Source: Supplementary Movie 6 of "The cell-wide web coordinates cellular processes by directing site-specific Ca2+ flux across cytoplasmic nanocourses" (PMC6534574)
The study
The authors image calcium in smooth muscle cells freshly isolated from the pulmonary arteries of adult male rats. They ask how one cell can use calcium for different jobs, and how the signals relate to its internal membranes and organelles.

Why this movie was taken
It is part of the description of cells to which no stimulating drug is reported to have been added. One differentiated (not cultured) myocyte is loaded with two dyes. Green is Fluo-4, a calcium indicator that the authors also use to show the cytoplasm; its brightness can reflect calcium level or the dye's local surroundings. Red is MitoTracker Red, which labels mitochondria. Single panel: a deconvolved confocal optical section, not a projection. No nuclear dye colour is visible in this movie. The paper gives 0.25 Hz sampling for dual labelling (one image every 4 s); 30 frames would be about 2 min if each frame is one time point. No clock or scale bar is visible. Calcium imaging was done at about 22 °C.

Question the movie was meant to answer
Where do the mitochondria lie relative to the Fluo-4 signal, and what, if anything, happens to their position and shape over time?

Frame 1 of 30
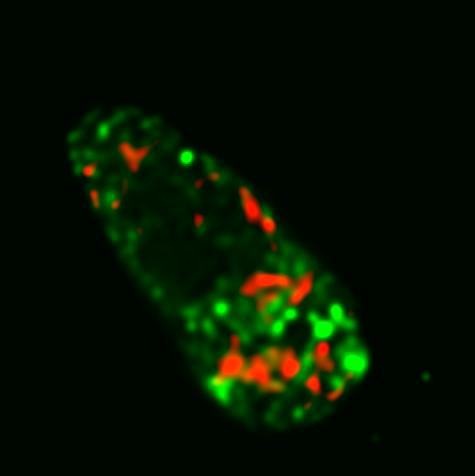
This is a resting pulmonary arterial myocyte, whose calcium is probably organised into local compartments rather than shared through one uniform pool. In smooth muscle generally, the sarcoplasmic reticulum stores calcium using ATP-driven SERCA pumps and releases it through ryanodine and IP3 receptors into narrow spaces facing the plasma membrane, other organelles or the nucleus. Depending on the site, that calcium can drive contraction, promote relaxation or influence gene expression. Mitochondria supply ATP and can take up calcium released nearby, so their position could determine which signals they sense or limit. The movie tests whether they hold that position.

At this moment, mitochondria are concentrated toward one pole as thick rods and rounded bodies, with a few smaller ones along the cell edge and at the opposite pole. They largely skirt a broad region of weak Fluo-4 signal, probably the nucleus, though no nuclear dye confirms it. Fluo-4 forms discrete bright foci, many among the polar mitochondria yet mostly beside them, with overlap at only a few contacts. These foci may be high-calcium sites or places where dye accumulates; one frame cannot decide. Separate mitochondrial profiles may also join outside this optical section, so they do not establish fragmentation.

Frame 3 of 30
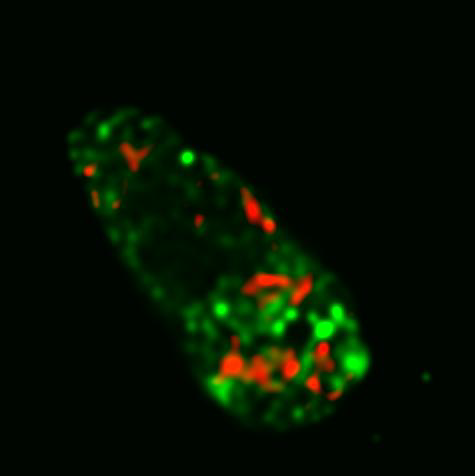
The myocyte holds its internal layout over this interval, about 8 s if each frame is one time point. The rods beside the weak-Fluo-4 region, the rounded mitochondria at the crowded pole and the pair along the cell edge keep their places relative to one another, with no visible fusion, division or directed transport. That suits organelles held by cytoskeleton or reticulum contacts, though 8 s is too short to exclude slow movement.

The Fluo-4 foci also persist beside the same mitochondria. Calcium sparks in smooth muscle typically last well under a second, so these foci are unlikely to be single sparks; sustained or repeatedly refreshed local calcium, or trapped dye, fits better. The Fluo-4 patch touching the outermost polar mitochondrion dims slightly, too little to call a calcium signal.

MitoTracker loses about a fifth of its summed signal, most of it in the first 4 s. The loss looks greatest in the thinnest and faintest mitochondria, but the large ones are too bright for the display to show theirs, so they are not necessarily spared. A loss spread across the cell in this way suggests bleaching or slight focus drift more than mitochondrial loss or depolarisation.

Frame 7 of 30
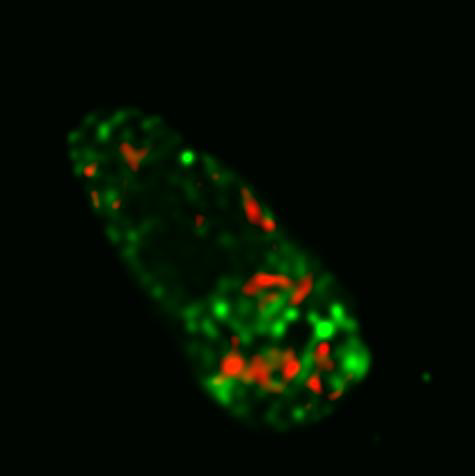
The myocyte stays at rest over these next 16 s or so (if each frame is one time point), with its outline unchanged. Sustained Fluo-4 brightness therefore coexists with no visible shortening. Either calcium at the foci is confined away from most of the contractile filaments, or some of the brightness is sequestered dye. No cell-wide rise or travelling wave appears, though brief events could fall between samples.

The mitochondria remain in place beside the same foci, including the rounded one against the brightest Fluo-4 body. Such stable pairing would let a mitochondrion repeatedly sense a nearby release site, but the movie does not show uptake.

The thin stalk on the large rounded polar mitochondrion stays continuous until the last frame, when its neck dims. This could be early constriction, but the Y-shaped mitochondrion at the opposite pole and other thin profiles fade too, so bleaching or slight focus drift is likelier than fission.

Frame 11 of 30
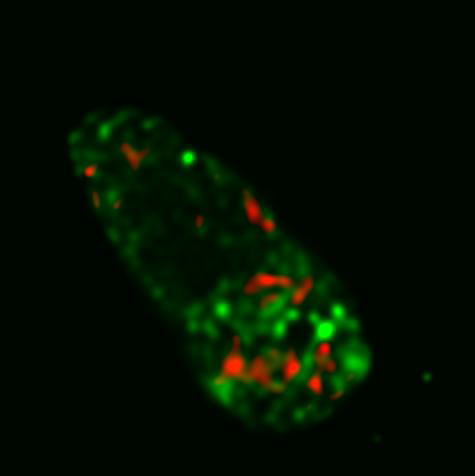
The resting myocyte still shows no mitochondrial transport, fusion or completed division over another 16 s or so. The large rounded polar mitochondrion keeps its stalk, which is now thin but continuous through the neck that had dimmed. This argues against the early constriction I raised at frame 7, because a dividing neck should narrow further and part. A flexible tubule tilting slightly through the optical section, or ordinary fluctuation of a weak signal, fits better.

Below the brightest Fluo-4 body, the mitochondrion's side lobe becomes more distinct while neighbouring profiles fade. Such mixed changes suggest slight focus or shape shifts on top of bleaching, not a shared loss of membrane potential.

The broad Fluo-4 patch at the crowded pole's edge dims by about a fifth. At least one compact focus, beside the dark space facing the nucleus-like region, dims almost as much, and others lose roughly a tenth; the brightest body looks steady partly because it exceeds the display's range. The loss is therefore not special to the patch, so bleaching is likelier than a local calcium fall. All these sites keep their places beside mitochondria that do not move, so the side-by-side arrangement survives the dimming.

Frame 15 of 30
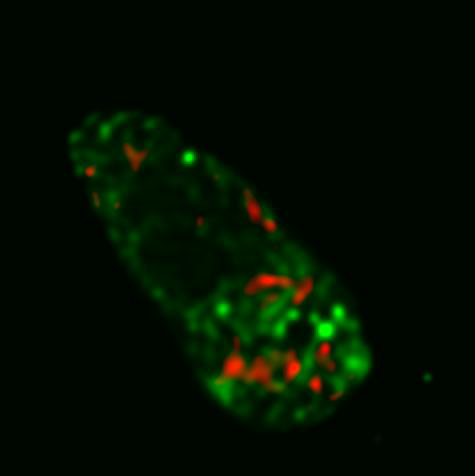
The myocyte now has about 56 s of near-fixed organisation behind it (if each frame is one time point), and this interval adds no transport, fusion or division. The arched rod and its oblique neighbour, the pair along the cell edge and the Y-shaped mitochondrion all keep their places. In other work on native, differentiated smooth muscle, mitochondria are largely immobile, whereas in proliferating cells they move more; this cell fits the first pattern. Tethering to reticulum or cytoskeleton probably holds them, though neither is labelled here.

The large rounded mitochondrion's stalk is dimmer but still attached, so it shows no fission. The small profile under the arched rod keeps fading in place, as bleaching or slight focus drift would produce. The side lobe beneath the brightest Fluo-4 body dims again, so its clearer outline at frame 11 was probably focus rather than remodelling.

The compact Fluo-4 foci persist and the broad polar patch shows little further decline, which weakens the case for a continuing calcium fall there.

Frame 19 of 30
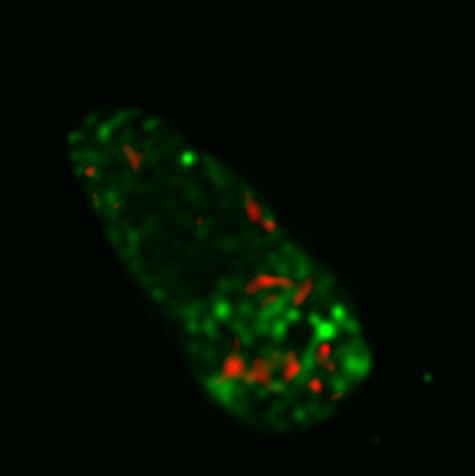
The myocyte keeps its mitochondria in place for about another 16 s, but the Y-shaped one at the quiet pole now shows only one clear arm. Its other arm weakens gradually, most obviously in the last frame, while its body stays put. A mitochondrion can withdraw a tubule, but an arm tilting out of the optical section or bleaching below detection is likelier, since the faint profile under the nearby cell edge also disappears. The large rounded mitochondrion remains joined to its dim stalk, so fission is still not seen.

Fluo-4 also keeps its fine pattern, including the strand running from the brightest body between two polar mitochondria. Free calcium and mobile dye should spread over such short distances within seconds, so something must maintain this pattern: release balanced by local removal, membrane-bounded spaces, or dye held in organelles. The mitochondria flanking the strand may help confine it, but their position alone does not show calcium uptake.

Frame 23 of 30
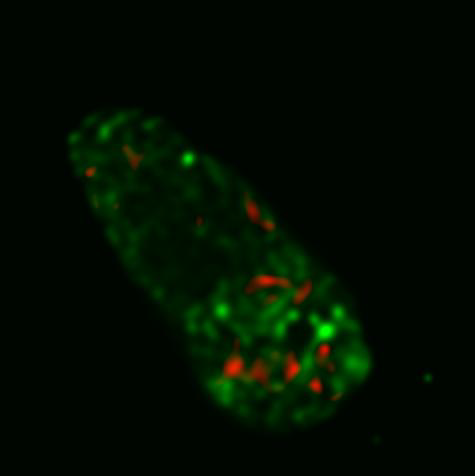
The myocyte still shows no mitochondrial transport, fusion or division after about 88 s (if each frame is one time point). At the quiet pole, the Y-shaped mitochondrion keeps a short stub of its second arm while its body stays put; the outer part of that arm has not come back. No detached piece appears beside it, so division is unsupported, but withdrawal of a tubule and fading below detection cannot be told apart. Fading is likelier, because MitoTracker drops by about another fifth across the cell, and the large rounded mitochondrion keeps its stalk. Several thin or faint profiles, including the side lobe below the brightest Fluo-4 body, weaken without consistent shape change, which again favours bleaching or focus over depolarisation.

Fluo-4 foci also keep their arrangement around a compact space that excludes both dyes, between the brightest body and the foci nearer the nucleus-like region. That space is probably an unlabelled vacuole or organelle. If so, such internal barriers could help shape where calcium spreads, although the foci beside it may still be trapped dye.

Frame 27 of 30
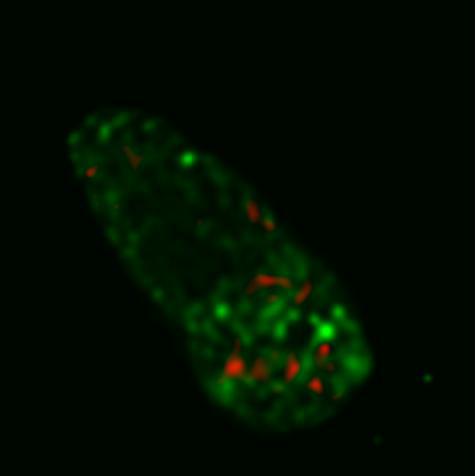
The myocyte keeps its mitochondria anchored after about 104 s (if each frame is one time point), although several now look shorter or thinner. The longer one of the cell-edge pair loses its tapered tip and a gap to its neighbour becomes clearer, while the dim mitochondrion beside the large rounded one loses its lower tail. Neither daughter fragments nor separating bodies appear, so bleaching of thin, weakly labelled ends or slight focus drift is likelier than retraction or fission. The large rounded mitochondrion's stalk fades and then returns, still attached.

Falling membrane potential could also weaken MitoTracker, but many MitoTracker Red dyes bind mitochondrial proteins, making brightness a poor running measure of potential. Depolarised mitochondria might also be expected to release calcium or take up less; no matching Fluo-4 rise appears beside the fading ones, though that does not exclude depolarisation. The compact foci and the dye-excluding space also persist, consistent with a stable internal framework.

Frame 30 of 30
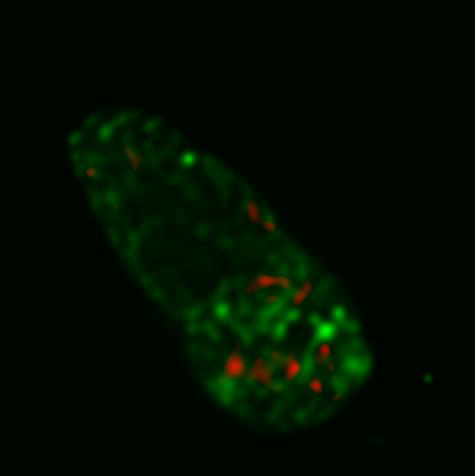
The resting myocyte ends the recording with its mitochondria still anchored, about 116 s in (if each frame is one time point), and with no transport, fusion or completed division seen. The dim mitochondrion beside the large rounded one shows its lower tail again, so the tail loss I noted at frame 27 was not lasting retraction. The smaller member of the cell-edge pair fades and then recovers in place. Bleaching alone cannot restore signal, but several mitochondria brighten together in the last frame while others dim, so slight focus shifts or fluctuation of weak signal explain this at least as well as flexing. The large mitochondrion's stalk remains faint but attached.

The Fluo-4 foci keep their places, mostly beside mitochondria with few overlaps, and no cell-wide rise or shortening appears. Such fixed geometry could let each mitochondrion sense or buffer only nearby release sites, helping keep signals separate. That remains a guess: the movie shows stable proximity in one plane over two minutes, not calcium transfer or the tethers themselves.

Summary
In smooth muscle generally, the reticulum releases calcium into narrow spaces, and nearby mitochondria can supply ATP or take calcium up. This resting myocyte kept such a spatial arrangement nearly fixed for about 116 s, if each frame is one time point. Mitochondria crowded one pole, with a few along the cell edge and at the other pole. The brightest Fluo-4 foci lay mostly beside them, and a broad weak-Fluo-4 region was probably the nucleus. The broad Fluo-4 patches and most compact foci dimmed together, losing roughly half their signal gradually, and kept their positions. They may be sustained local calcium or trapped dye. No cell-wide rise, wave or shortening appeared. In other myocytes of this kind, small calcium hotspots oscillate over seconds [PMC7587525], too fast for sampling every 4 s to follow reliably. No mitochondrial transport, fusion or completed division was seen. MitoTracker lost about four fifths of its summed signal, and thin ends disappeared first. Some faded parts reappeared. Bleaching, with slight focus shifts or fluctuation of weak signal, explains this better than remodelling, although depolarisation is not excluded.

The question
The movie answers this well for position, in one optical section. Mitochondria lie mostly beside the brightest Fluo-4 foci, with less than 2% of their area overlapping the brightest twentieth of the Fluo-4 signal in frame 1, and largely skirt the nucleus-like region. From frame 7 on, the main ones stay within about half a percent of the cell's length of their places. In the same study's lysosome movie, many labelled bodies visibly shift or change partners, so immobility here is a property of these mitochondria and not of imaging too coarse to see movement. Other work on this cell type also reports static mitochondrial clusters within the Fluo-4 network while some lysosomes migrate [PMC7587525].

Shape is less certain. Large mitochondria keep their basic forms, but the Y-shaped one has lost most of one arm by frame 30 and the longer cell-edge one has lost its tapered tip. Fading can mimic both, and the early brightness of the large ones exceeds the display, which makes them look thicker at first. With no clear calcium event and no stimulus, the movie cannot show whether mitochondria shape the calcium signals.

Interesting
Between two polar mitochondria, both dyes form a small ring around a darker centre, clearest in frame 7 and still faint at frame 30. This could be a mitochondrion curled around another organelle, or reticulum wrapping mitochondria. I have low confidence, because out-of-plane blur could create it. Electron microscopy or super-resolution imaging with a reticulum label would test it.

A small mitochondrion beside a faint Fluo-4 spot sits within the weak-Fluo-4 region from frame 1, fading to near invisibility by frame 30. It could occupy a nuclear fold or lie just above or below the nucleus. Its position is clear in this plane, but the interpretation is a guess. Z-stacks with DNA and lamin labels would decide.

Fluo-4 falls by about half in bright structures but hardly at all in the nucleus-like region. Uniform bleaching alone should lower both in proportion. Dye could be leaking out of bright compartments and replenishing the weak region, or image processing could be holding up the weakest signal. I have moderate confidence in the difference and low confidence in its cause. Bleaching one focus and watching for refilling, with a calcium-insensitive dye alongside and unprocessed images, would separate these.

